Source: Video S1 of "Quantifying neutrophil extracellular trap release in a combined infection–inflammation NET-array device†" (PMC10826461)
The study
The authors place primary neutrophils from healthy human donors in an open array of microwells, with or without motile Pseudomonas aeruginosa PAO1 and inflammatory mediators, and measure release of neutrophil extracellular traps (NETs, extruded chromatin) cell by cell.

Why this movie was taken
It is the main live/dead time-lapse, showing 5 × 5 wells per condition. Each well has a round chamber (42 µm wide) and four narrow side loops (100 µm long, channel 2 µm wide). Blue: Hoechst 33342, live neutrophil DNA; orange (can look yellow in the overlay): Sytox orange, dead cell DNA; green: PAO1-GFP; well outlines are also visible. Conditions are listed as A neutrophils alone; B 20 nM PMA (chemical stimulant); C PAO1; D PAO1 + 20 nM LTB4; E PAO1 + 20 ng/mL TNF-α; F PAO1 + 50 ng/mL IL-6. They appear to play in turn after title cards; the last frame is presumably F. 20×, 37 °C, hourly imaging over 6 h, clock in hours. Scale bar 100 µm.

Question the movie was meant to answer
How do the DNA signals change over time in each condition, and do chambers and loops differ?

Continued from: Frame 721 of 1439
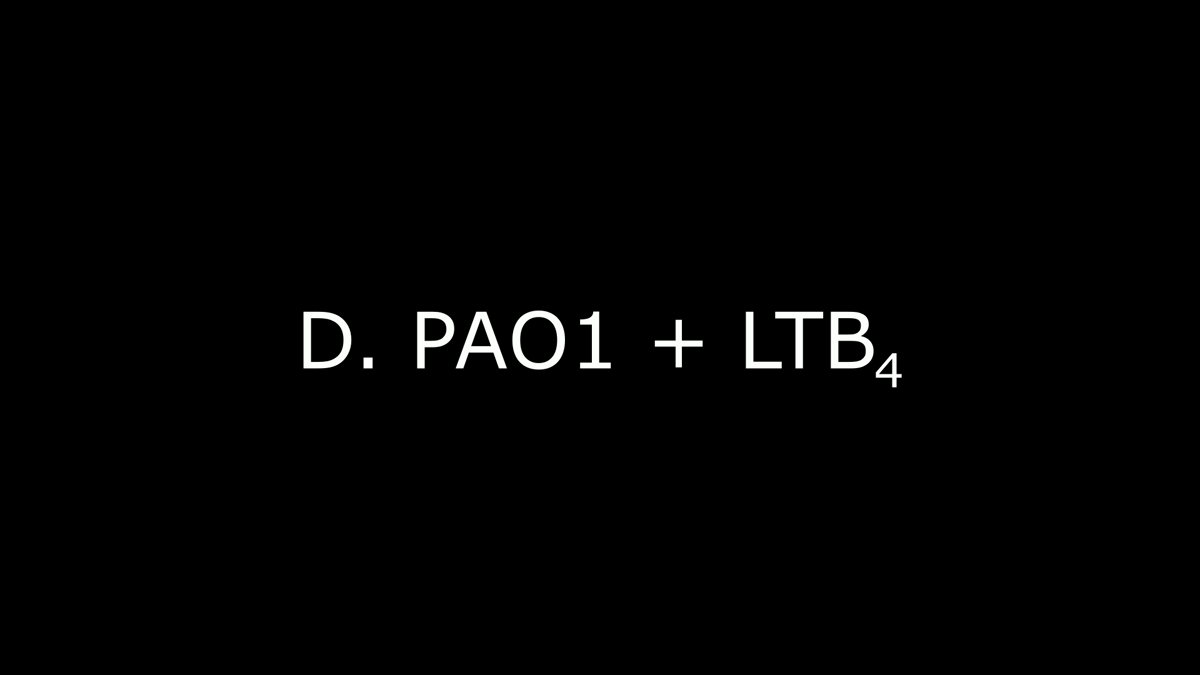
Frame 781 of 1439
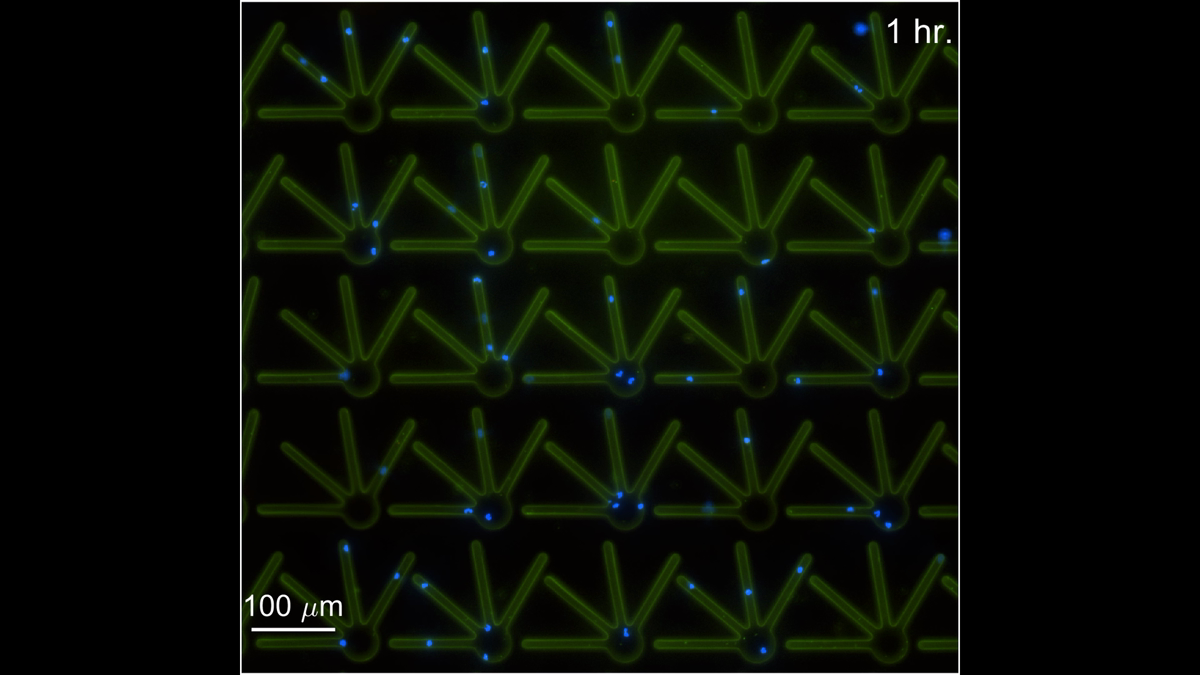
Neutrophils meeting PAO1 with LTB4 are still alive at 1 h: of roughly 60 nuclei, none is clearly Sytox-positive, so LTB4 has not triggered immediate lysis. Most nuclei are compact and some show separate lobes. They are scattered singly or in small groups through loops and chambers, with no large cluster to suggest swarming, though one time point cannot show whether cells have moved.

About eight to ten nuclei, mostly in loops, are already dim and diffuse in Hoechst without Sytox, more than I noted at 1 h with PAO1 alone. Some may be primed cells starting to loosen their chromatin, since similar hazy nuclei later became Sytox-positive under PMA and PAO1. Cells lying at another depth would look the same, as the large blurred nuclei outside the wells probably do, so their fate by 2–3 h is the test.

Only sparse GFP specks are visible, one beside a loop nucleus, so bacterial contact is probably still limited.

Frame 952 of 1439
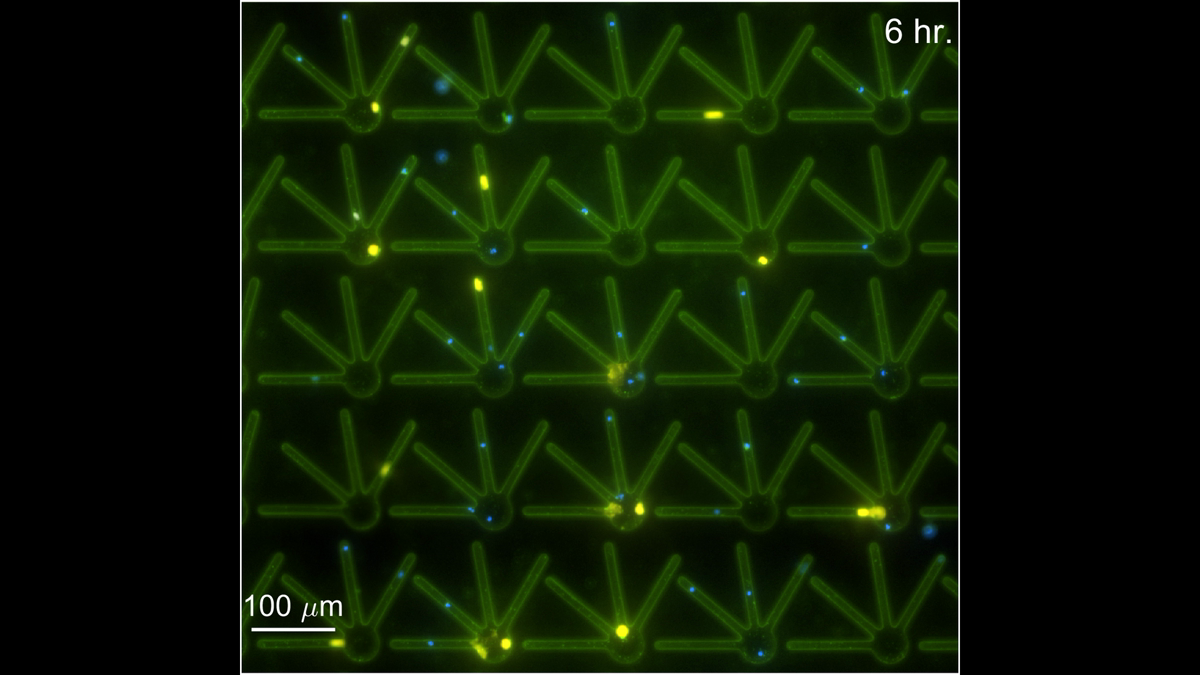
PAO1 with LTB4 again kills a scattered minority, beginning by 2 h. Sytox-positive sites rise from none at 1 h to three, about six, eight and twelve at 2, 3, 4 and 5 h, and about seventeen of roughly 60 at 6 h. That is only slightly above PAO1 alone, so any LTB4 effect is unproven.

Several deaths look NET-like: a chamber cell becomes a granular cloud about 25 µm across between 2 and 3 h, then loosens and dims while adjacent nuclei stay intact. Loop chromatin forms rods instead. By 6 h about half of the chamber cells are Sytox-positive but only about a fifth of those in loops; chamber cells seem over-represented among the dead, but counts are small.

More than a third of the intact nuclei in the wells change place between 1 and 2 h and more than a quarter by 3 h, about twice the share with PAO1 alone at the first step; by 5 h none does. This fits early crawling, perhaps boosted by LTB4, that then stops, although settling cells could contribute. The hazy nuclei I suspected of decondensing have mixed fates: one sharpens and survives, another gains Sytox only at 6 h, so haze often reflected depth.

GFP specks and haze increase, and some intact nuclei overlap GFP, suggesting bacterial growth and attachment or uptake.

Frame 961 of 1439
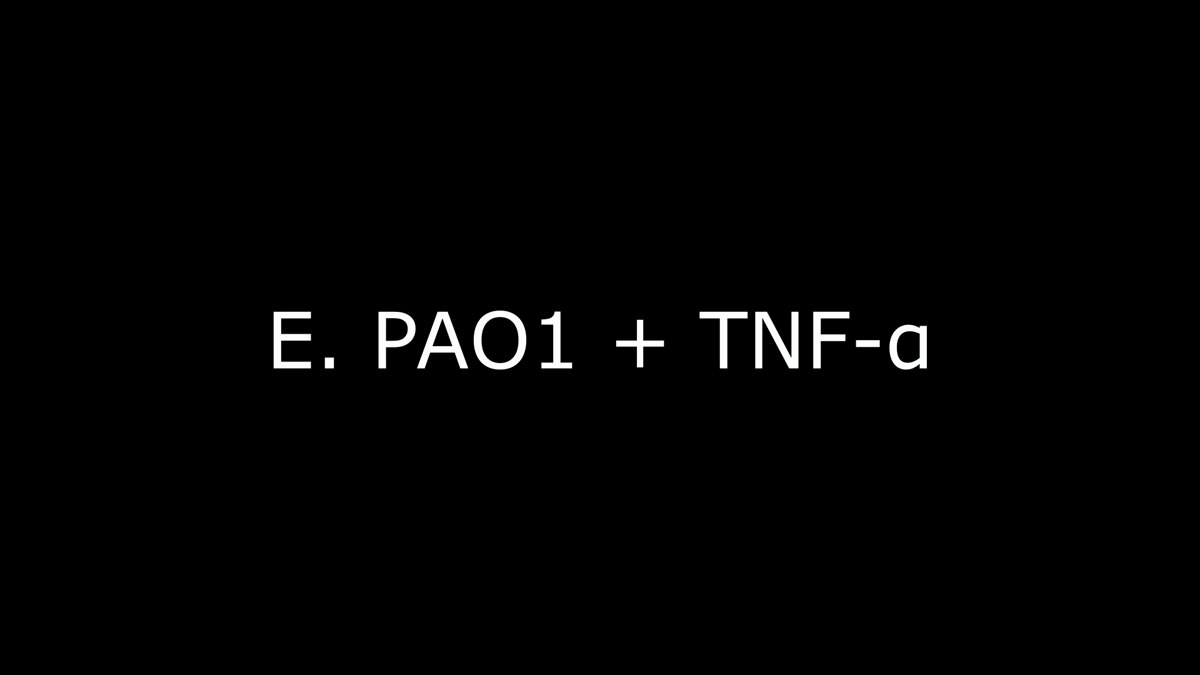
No neutrophils or bacteria are visible yet: this card moves to a new population meeting PAO1 plus TNF-α, so their response is still unseen.

TNF-α is a cytokine released largely by macrophages that sense infection. Unlike LTB4, it is not mainly an attractant. In other work, its receptors TNFR1 and TNFR2 prime the NADPH oxidase, partly through p38 MAPK phosphorylating p47phox, and activate β2 integrins, so neutrophils adhere more firmly and respond more strongly to a second stimulus such as bacteria.

I would guess at less crawling than with LTB4, and either earlier NET release or better bacterial killing. TNF-α can also push some neutrophils into early apoptosis while NF-κB signalling protects others. Apoptotic nuclei would shrink and exclude Sytox at first, so they could pass as live cells here. The PAO1-only and LTB4 results, about fourteen and seventeen Sytox-positive sites at 6 h, are close enough that only a clear departure would suggest a TNF-α effect.

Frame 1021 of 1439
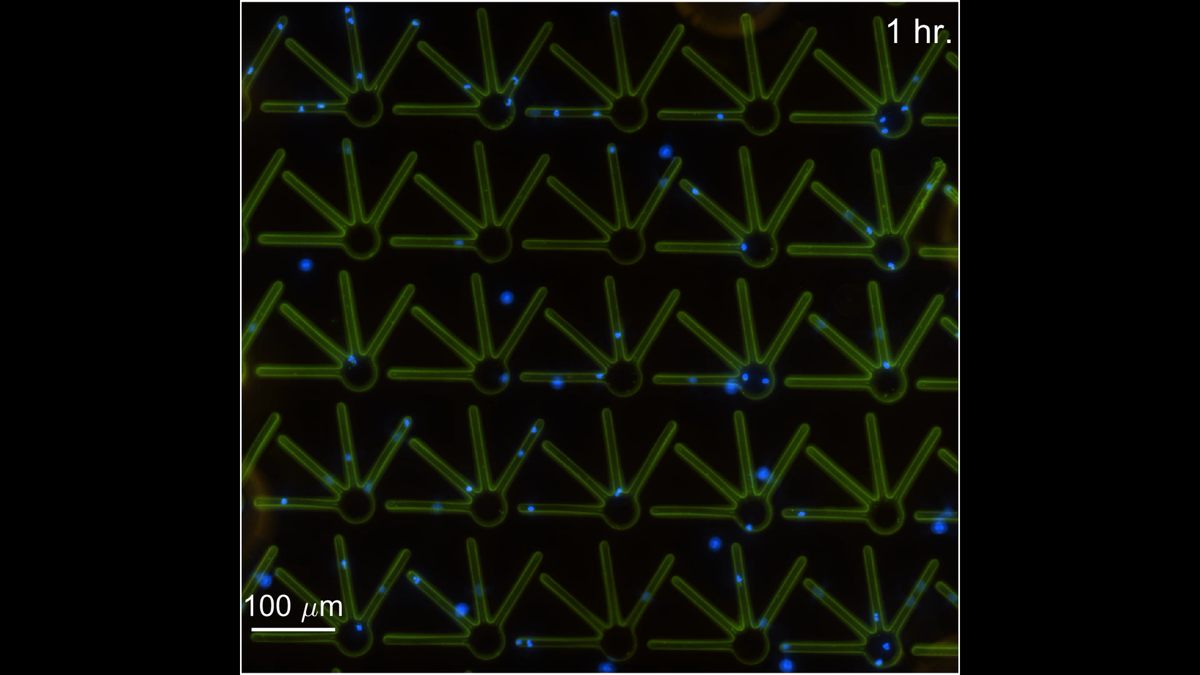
Neutrophils meeting PAO1 with TNF-α keep their membranes intact at 1 h: none of roughly 70 nuclei in the wells is clearly Sytox-positive, so TNF-α has not speeded lysis into the first hour. Many nuclei are compact and some still show lobes. None is obviously fragmented, so the early apoptosis I raised is not evident, although single shrunken nuclei could be missed.

About fifteen nuclei, mostly in loops, look dim and diffuse. Given the mixed fates under LTB4, I read these mainly as cells at other depths, with early decondensation possible in a few.

PAO1 remains sparse and uneven. GFP specks lie against a lobed nucleus at one chamber's edge, suggesting contact or uptake, and a brighter cluster near one loop end, with a neutrophil close by, could be a bacterial aggregate or debris. Priming of the oxidase and integrins is probably under way but unreported by these dyes. Whether nearby cells die first is the next test.

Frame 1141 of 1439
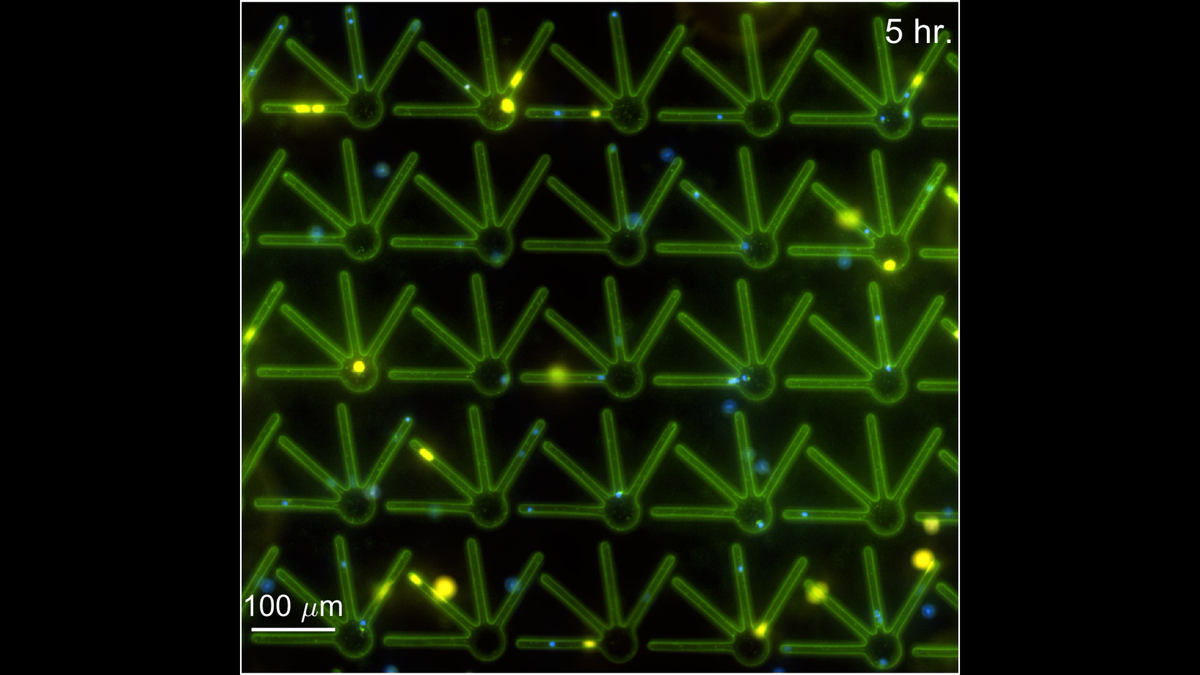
PAO1 with TNF-α kills neutrophils in a scattered, accelerating sequence, leaving most alive at 5 h. Sytox-positive sites rise from none at 1 h to about three, eight, fifteen and twenty at 2, 3, 4 and 5 h. Even without several hazy sites outside or above the wells, that exceeds the roughly twelve at 5 h with LTB4, so TNF-α may hasten death, though starting numbers and bacterial load could also explain the difference.

My guess of less crawling than with LTB4 does not hold for the first step: more than a third of intact nuclei in the wells change place between 1 and 2 h, as with LTB4. By 3 h only about an eighth do so, and later very few, so the cells may stop sooner.

Several loop nuclei become channel-filling rods, one about 25 µm long, which fits decondensed chromatin. Chamber deaths here are mostly compact and rounded, so toxin-driven lysis or swelling without extrusion is equally plausible.

Bacterial contact predicts death poorly: the speck-associated chamber nucleus gains Sytox by 4 h, but the neutrophil beside the brighter cluster remains intact, as do cells overlapping GFP at another chamber's loop mouth. GFP specks and haze increase, probably reflecting bacterial growth, though the brighter well outlines suggest display scaling contributes.

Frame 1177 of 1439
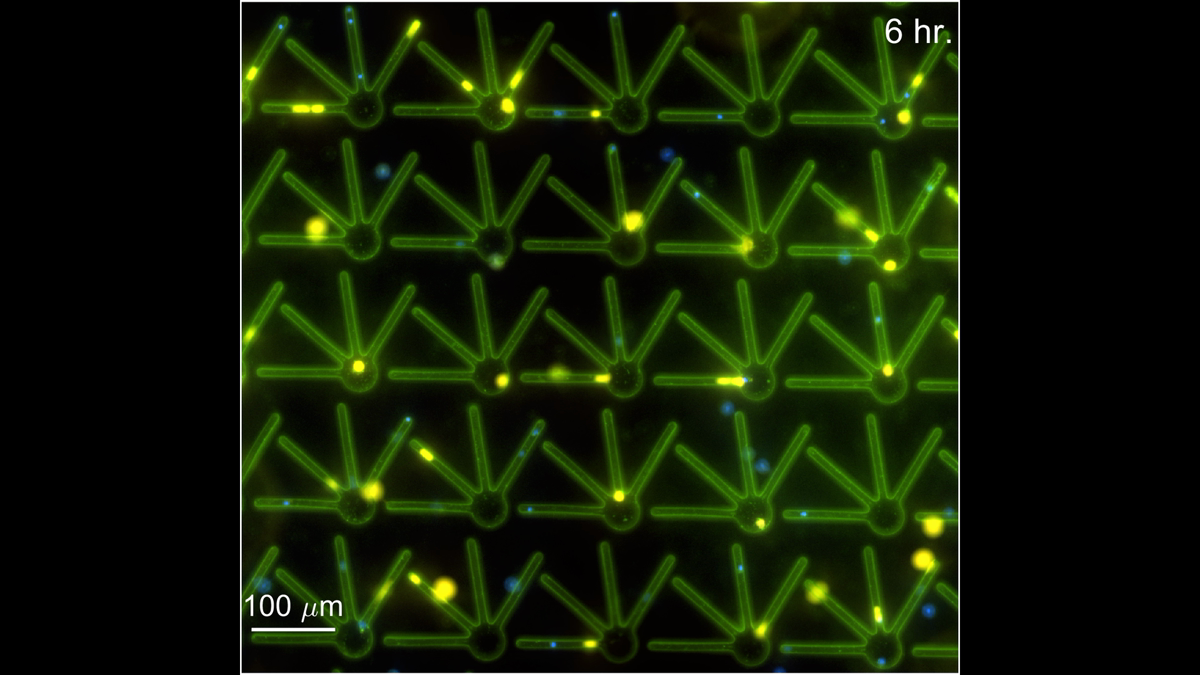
PAO1 with TNF-α now kills neutrophils in a late surge. Sytox-positive sites rise from about twenty to nearly forty between 5 and 6 h, including several hazy cells outside or above the wells, leaving roughly half the population intact. This is clearly above PAO1 alone or with LTB4, though load or donor differences remain possible.

Loops and chambers gain similar numbers of new deaths, about six or seven each, but chambers hold far fewer cells. About three quarters of chamber cells are now Sytox-positive, against about half in loops, so the surge falls more heavily on chambers, although the chamber total is only about fifteen. It strikes separate wells, so a shared trigger is plausible, such as accumulating secreted bacterial toxins acting on TNF-primed cells; closer crowding or easier bacterial access in chambers could add to it. Loop chromatin again fills the channel, with one rod about 30 µm long, possibly from two cells. New chamber signals are mostly rounded, so lysis remains possible. One loop nucleus turns larger and dimmer without Sytox, perhaps decondensing.

I was too quick to dismiss bacterial contact: the GFP-overlapping cells at the loop mouth have died, as have several other pale, bright nuclei. That paleness could instead be early Sytox leakage.

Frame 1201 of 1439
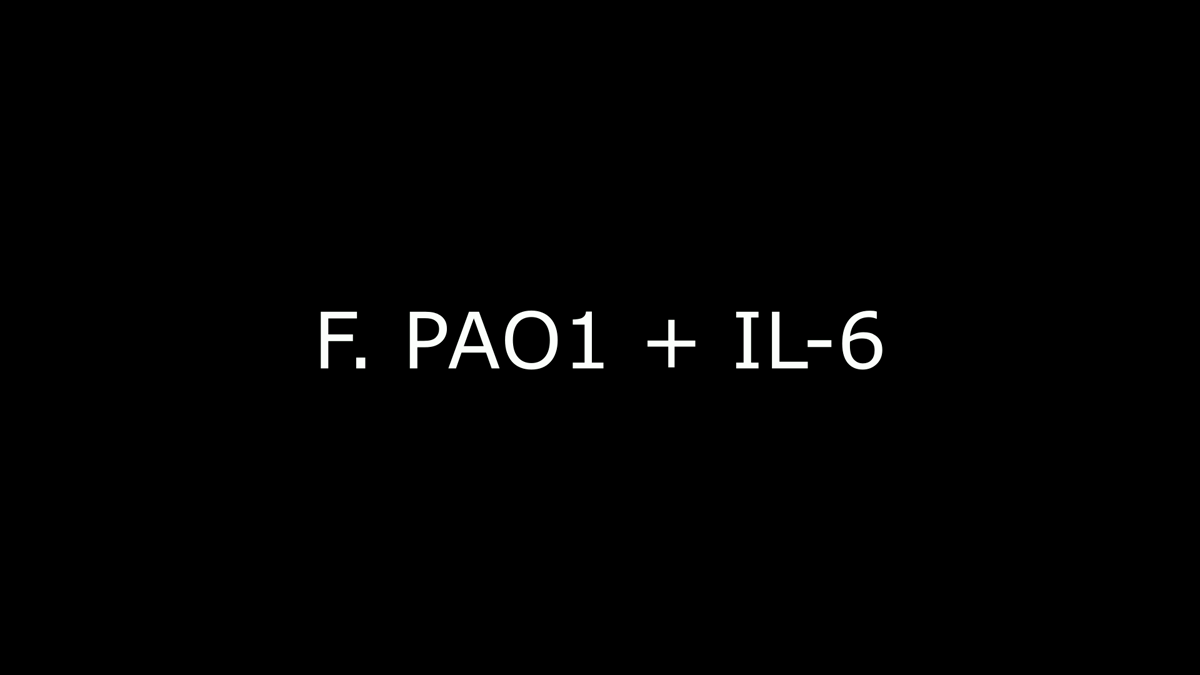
No neutrophils or bacteria are visible yet: this card ends the TNF-α sequence and introduces a new population meeting PAO1 plus IL-6, so their response is still unseen.

IL-6 is a cytokine made by macrophages, endothelium and other cells during infection. It signals through IL-6R and gp130 to JAK kinases and STAT3, acting largely by changing gene expression, whereas TNF-α can prime the oxidase and integrins within minutes. In other work, neutrophils carry IL-6R and can shed it, but reports disagree on how strongly IL-6 affects their survival, oxidative burst or NET release.

I would therefore guess at a weaker or later effect than with TNF-α, nearer the fourteen or so Sytox-positive sites at 6 h with PAO1 alone. A late surge like the one just seen would instead suggest either that IL-6 also sensitises the cells, or that bacterial growth and toxins vary enough between runs to drive it. Without an IL-6-only condition, these alternatives will be hard to separate.

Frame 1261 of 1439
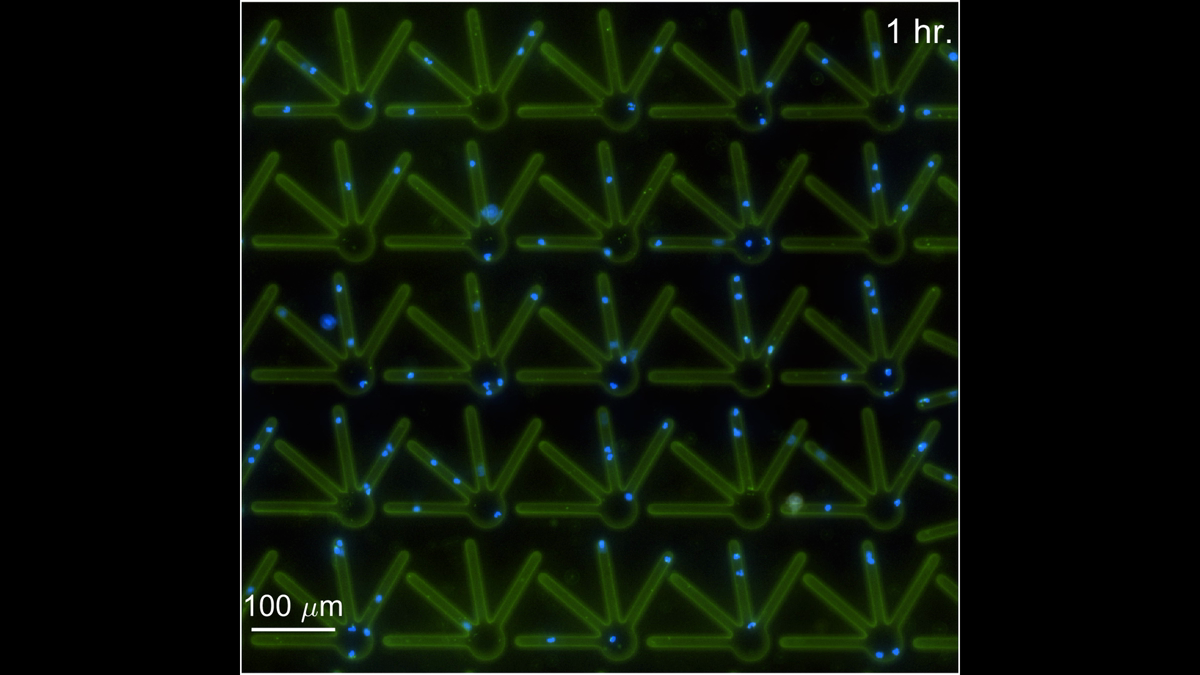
Neutrophils meeting PAO1 with IL-6 are almost all alive at 1 h: among nearly 100 nuclei, none in the wells is clearly Sytox-positive, so IL-6 has not brought on early lysis. Most nuclei are compact, and several in chambers and loops still show separate lobes. A pale, diffuse patch about 20 µm across at one loop end is the exception; it could be a dying cell with bacteria attached, or debris above the wells.

About ten nuclei are dim and blurred, which I again attribute mainly to depth. Two nuclei in one well's loops are unusually pale and bright, a look that preceded death in some cells under TNF-α, so they are worth following.

PAO1 already looks denser than in the other bacterial wells at this hour: chambers together hold about seventeen GFP specks, against three to six before, and more GFP haze, although their outlines are no brighter. One speck touches a lobed nucleus, suggesting early contact or uptake. With more neutrophils as well, this field starts from a different infection, so its outcome cannot be credited to IL-6 alone. IL-6 may already be activating STAT3, but these markers do not report it. This quiet start otherwise resembles the other bacterial conditions, so any IL-6 effect must emerge later.

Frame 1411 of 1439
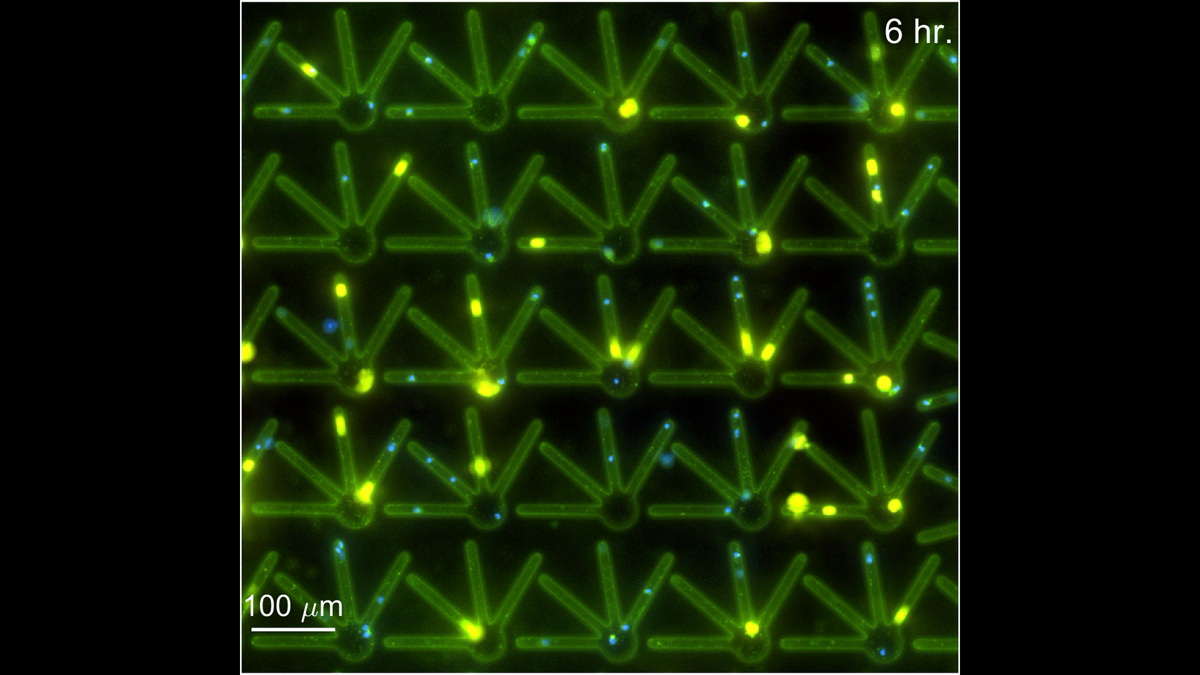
PAO1 with IL-6 kills neutrophils slowly at first, then in a late surge. Sytox-positive sites number about seven at 2 and 3 h, fourteen at 4 h, twenty at 5 h and just over thirty at 6 h, roughly a third of nearly 100 nuclei. That is nearer PAO1 alone (about a quarter) than TNF-α, so any IL-6 effect looks small, the more so as these wells began with more visible bacteria. Since the late rise recurs without TNF-α, bacterial growth and accumulating toxins may contribute to it in both; GFP specks and haze again increase. As in the other bacterial wells, neutrophils move early: nearly a third change place between 1 and 2 h and about a fifth by 3 h, then few do.

Both pale nuclei I flagged die: one by 4 h, the other, overlapping GFP from 2 h, only by 6 h, so contact did not kill at once. The pale patch at the loop end is strongly Sytox-positive by 2 h. I leaned too heavily on depth: at least five hazy nuclei later gained Sytox, so some were probably decondensing.

Loops mould chromatin into rods of about 20–30 µm, consistent with NETs. Chambers hold rounder clouds, where lysis remains possible. Both compartments join the surge, leaving about four in ten chamber cells and three in ten loop cells Sytox-positive.

